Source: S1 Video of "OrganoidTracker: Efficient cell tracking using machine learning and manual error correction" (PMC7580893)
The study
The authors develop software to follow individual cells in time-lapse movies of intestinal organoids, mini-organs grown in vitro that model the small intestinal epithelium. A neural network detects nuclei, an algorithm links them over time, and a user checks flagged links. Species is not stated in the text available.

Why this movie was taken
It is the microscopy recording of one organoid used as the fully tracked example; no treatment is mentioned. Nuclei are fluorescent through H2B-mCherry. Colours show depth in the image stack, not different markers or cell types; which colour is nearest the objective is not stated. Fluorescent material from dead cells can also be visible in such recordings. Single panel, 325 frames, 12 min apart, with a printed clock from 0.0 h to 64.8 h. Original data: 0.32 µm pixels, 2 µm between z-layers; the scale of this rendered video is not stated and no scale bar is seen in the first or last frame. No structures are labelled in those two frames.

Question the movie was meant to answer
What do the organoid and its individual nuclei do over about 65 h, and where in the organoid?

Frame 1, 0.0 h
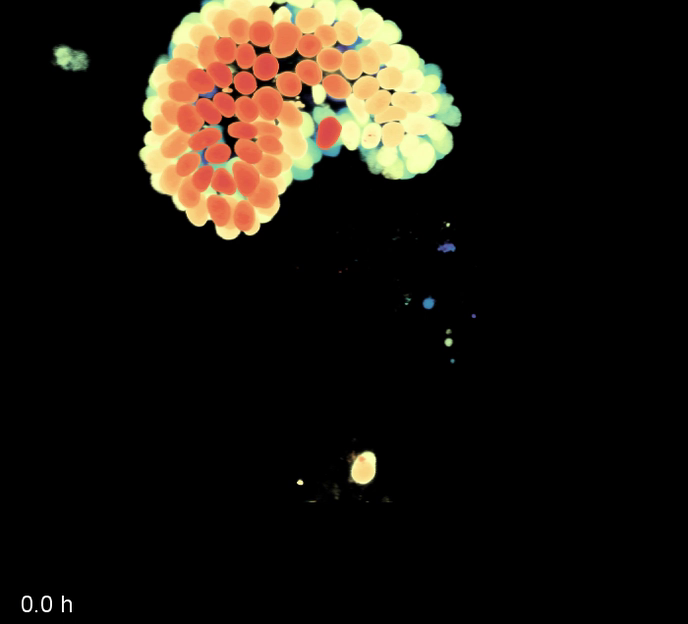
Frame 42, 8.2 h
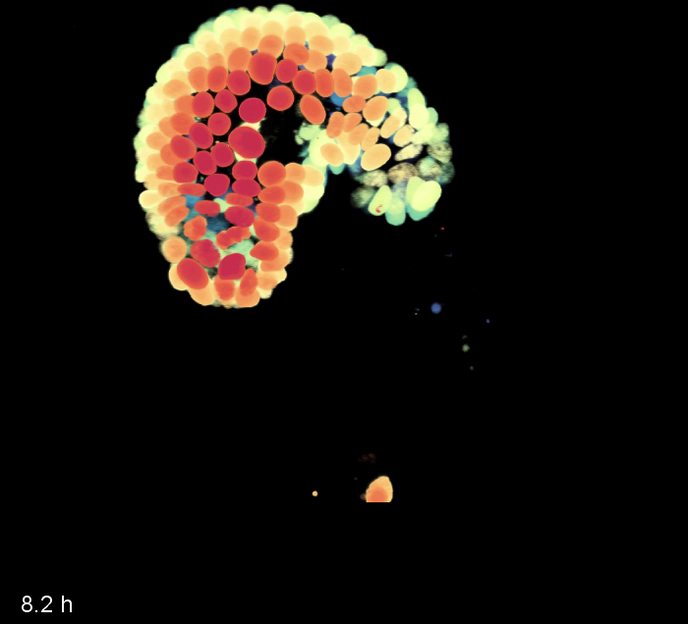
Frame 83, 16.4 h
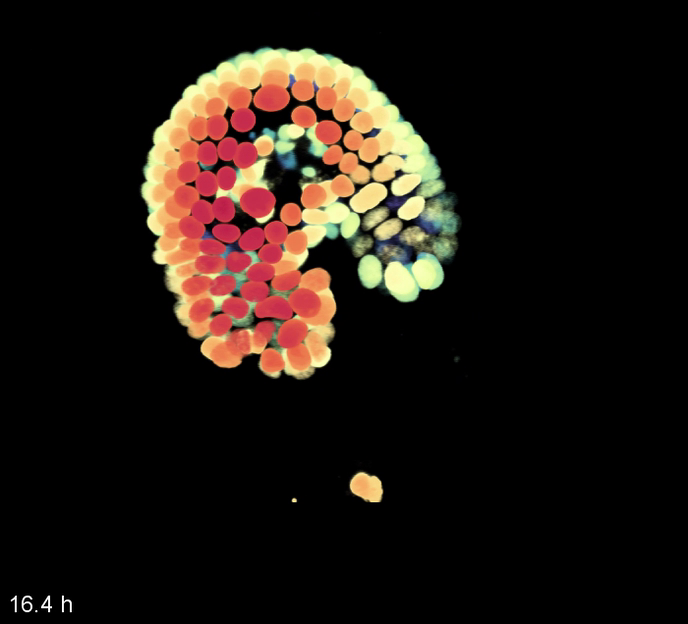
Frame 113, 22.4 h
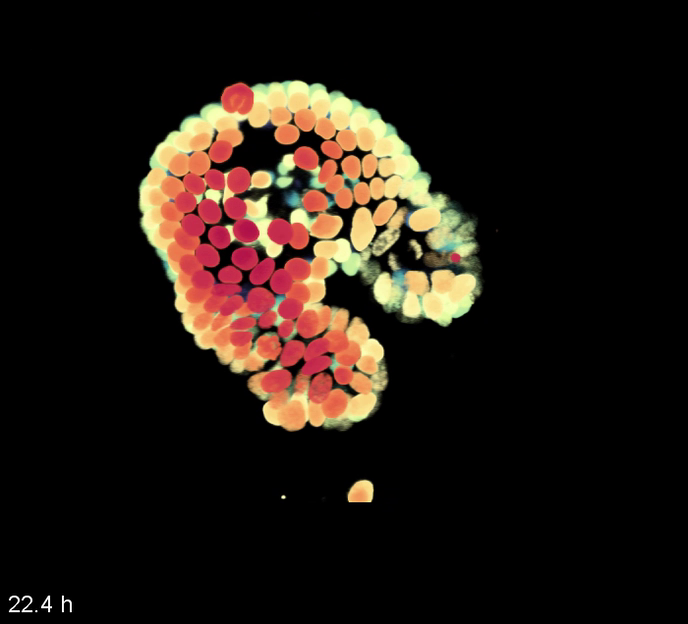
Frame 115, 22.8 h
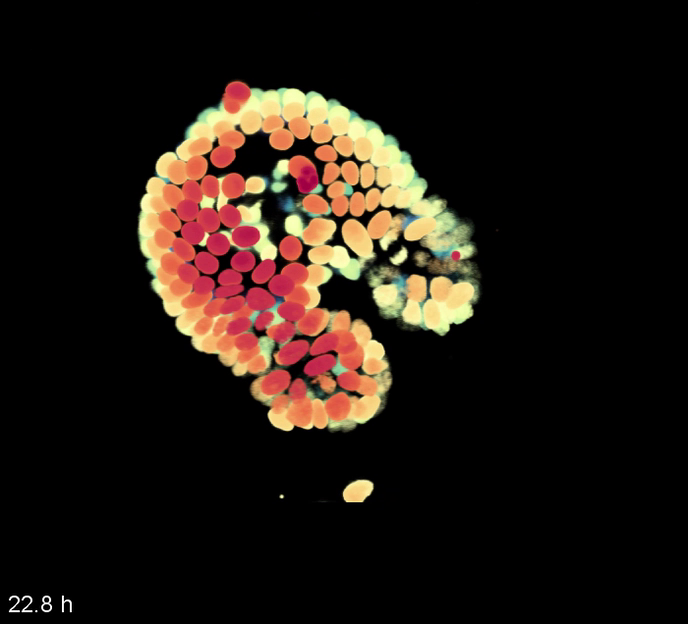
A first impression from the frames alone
Several dying cells appear to leave toward the basal (outer) side while others in the same organoid go into the lumen. Frames: a bridge nucleus lies outside the epithelium by frame 19. A swollen body overlies the convex back at 112-115. A flank nucleus bulges at 260-278, is free and lobed by 287, then stays outside as a compact body. Other nuclei sink into the body's interior and fragment. Established: normal intestinal shedding is apical, into the lumen. Inference: extrusion polarity is mixed within one epithelium, perhaps set by local curvature, crowding or altered contractility, since the exits seen are at the bridge, back and flanks.

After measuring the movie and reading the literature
A gut organoid nucleus leaves on the outside
In a 65-hour film of one mini-gut, one nucleus clearly leaves the cell layer on its outer side and becomes lobed, a few others may do so, and at least one sinks into the central cavity as is usual for gut lining.

What could not be tested comes first. There is no membrane, basement-membrane or death marker, no raw stack, no second organoid and no perturbation. So 'basal' and 'dying' are inferences, and no cause was tested.

Intestinal epithelium normally sheds cells into the lumen. The first reader saw several cells leave this organoid on the outside. I examined seven outside bodies or clusters. One was followed through detachment, one is probable, three are possible and two have no visible origin.

The flank nucleus is the firm case. It protrudes for hours, then is free and lobed by frames 285-286. Its gap goes from 1.4-4.5 px to 16-22 px while its depth colour at 286-288 matches that at 274-281. Later it is compact again, its depth drifts, and one frame (285) gives a discordant depth, so its death is inferred.

The back event is probable. An enlarged nucleus (620 px; median 424) vanishes between 111 and 112 as a similar-sized, redder body appears on the rim and becomes lobed. Against it, the move falls between two frames, an envelope measure never places the body outside, and it leaves the field at 116. The authors' reconstruction bulges there, but also bulges at other times without a matched exit. A neighbouring nucleus then sinks and fragments in the lumen at 116-119.

The bridge body is not a demonstrated exit: it is already far above the bridge in depth at frame 1. The later 'bridge' event is a separate body over the lumen opening, source unseen. Crypt tip and neck fragments may be outward losses, but their origins were not followed.

So mixed exit direction is supported by one firm outward case and one inward case; I put at least one outward death at 85% and three or more at 45%. Curvature, crowding and contractility as causes are untested.

The source paper marks deaths in S1 Fig without direction and treats debris mainly as a detection problem; Figs 1-4 and S1 Appendix were not opened. The related eLife study identifies deaths by luminal extrusion or disintegration within the sheet. PMC9388485 already lists dead tracks as ending in the lumen or basally extruded in intestinal organoids. The general finding is therefore known. What is left is one weakly supported pair with opposite exits.

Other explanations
(1) Stray cells or debris on the surface: not plausible for the flank (about 5%); about 20% for the back; open for the bridge and centre bodies, whose origin was not seen, and for the crypt fragments. (2) Projection of internal bodies: under 5% for the flank (black gap); not excluded for crypt pieces overlying nuclei. (3) Mitosis: unlikely, about 5% for the back; dividing nuclei move apically and the bulging S3 sphere is grey, but S3 is limited by the authors' linking. (4) Imaging or handling stress: about 25% as a contributor; 112-119 spans the field shift at 116, though it starts before it. (5) Elimination of a polyploid or binucleate cell: about 20%, back only; enlarged and later lobed, but no division history traced and no DNA content measured. (6) Local curvature sets direction: about 10%, untested.

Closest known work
Nearest, opened: PMC9388485 (passages), H2B-mCherry intestinal organoids; its Fig 5f legend says dead tracks end 'inside the lumen or basally extruded'. Same: both directions of loss. Different: the legend concerns progeny of failed divisions; no map of exit direction in the passages read. Also opened: PMC9708068 (passages), mouse organoids filmed up to 65 h at 12 min; deaths are identified by extrusion into the lumen or disintegration within the sheet; basal exit not named in passages returned. Abstracts only: PMC4337653 (loss of S1P2 shifts extrusion basally), PMC12247696 (APC truncation impairs apical extrusion through tension), PMC10624923 (Wnt activation reverses RasV12-cell extrusion in intestinal epithelium), PMC10482390 (bidirectional extrusion in Xenopus), PMC7349681 (review). Left as new: only the single back/neighbour pair with opposite directions, which is weakly supported.

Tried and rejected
Envelope protrusion distance: rejected because it absorbed the bodies; it scored the back body inside the envelope throughout and lost the flank nucleus at 280-284. Largest-component gap: unreliable because the organoid splits into several components (false gaps of 92-144 px); replaced by a check, itself blank at 270-273, 282-284 and after 295. Bridge nucleus as an exit: rejected on depth. The 113-116 bridge event: it is the centre body. S2 for the flank nucleus: no identifiable match. Census by direction: not possible from the projection. Searches for curvature-directed or basal extrusion in intestinal organoids gave nothing direct, which is weak evidence from keyword search.

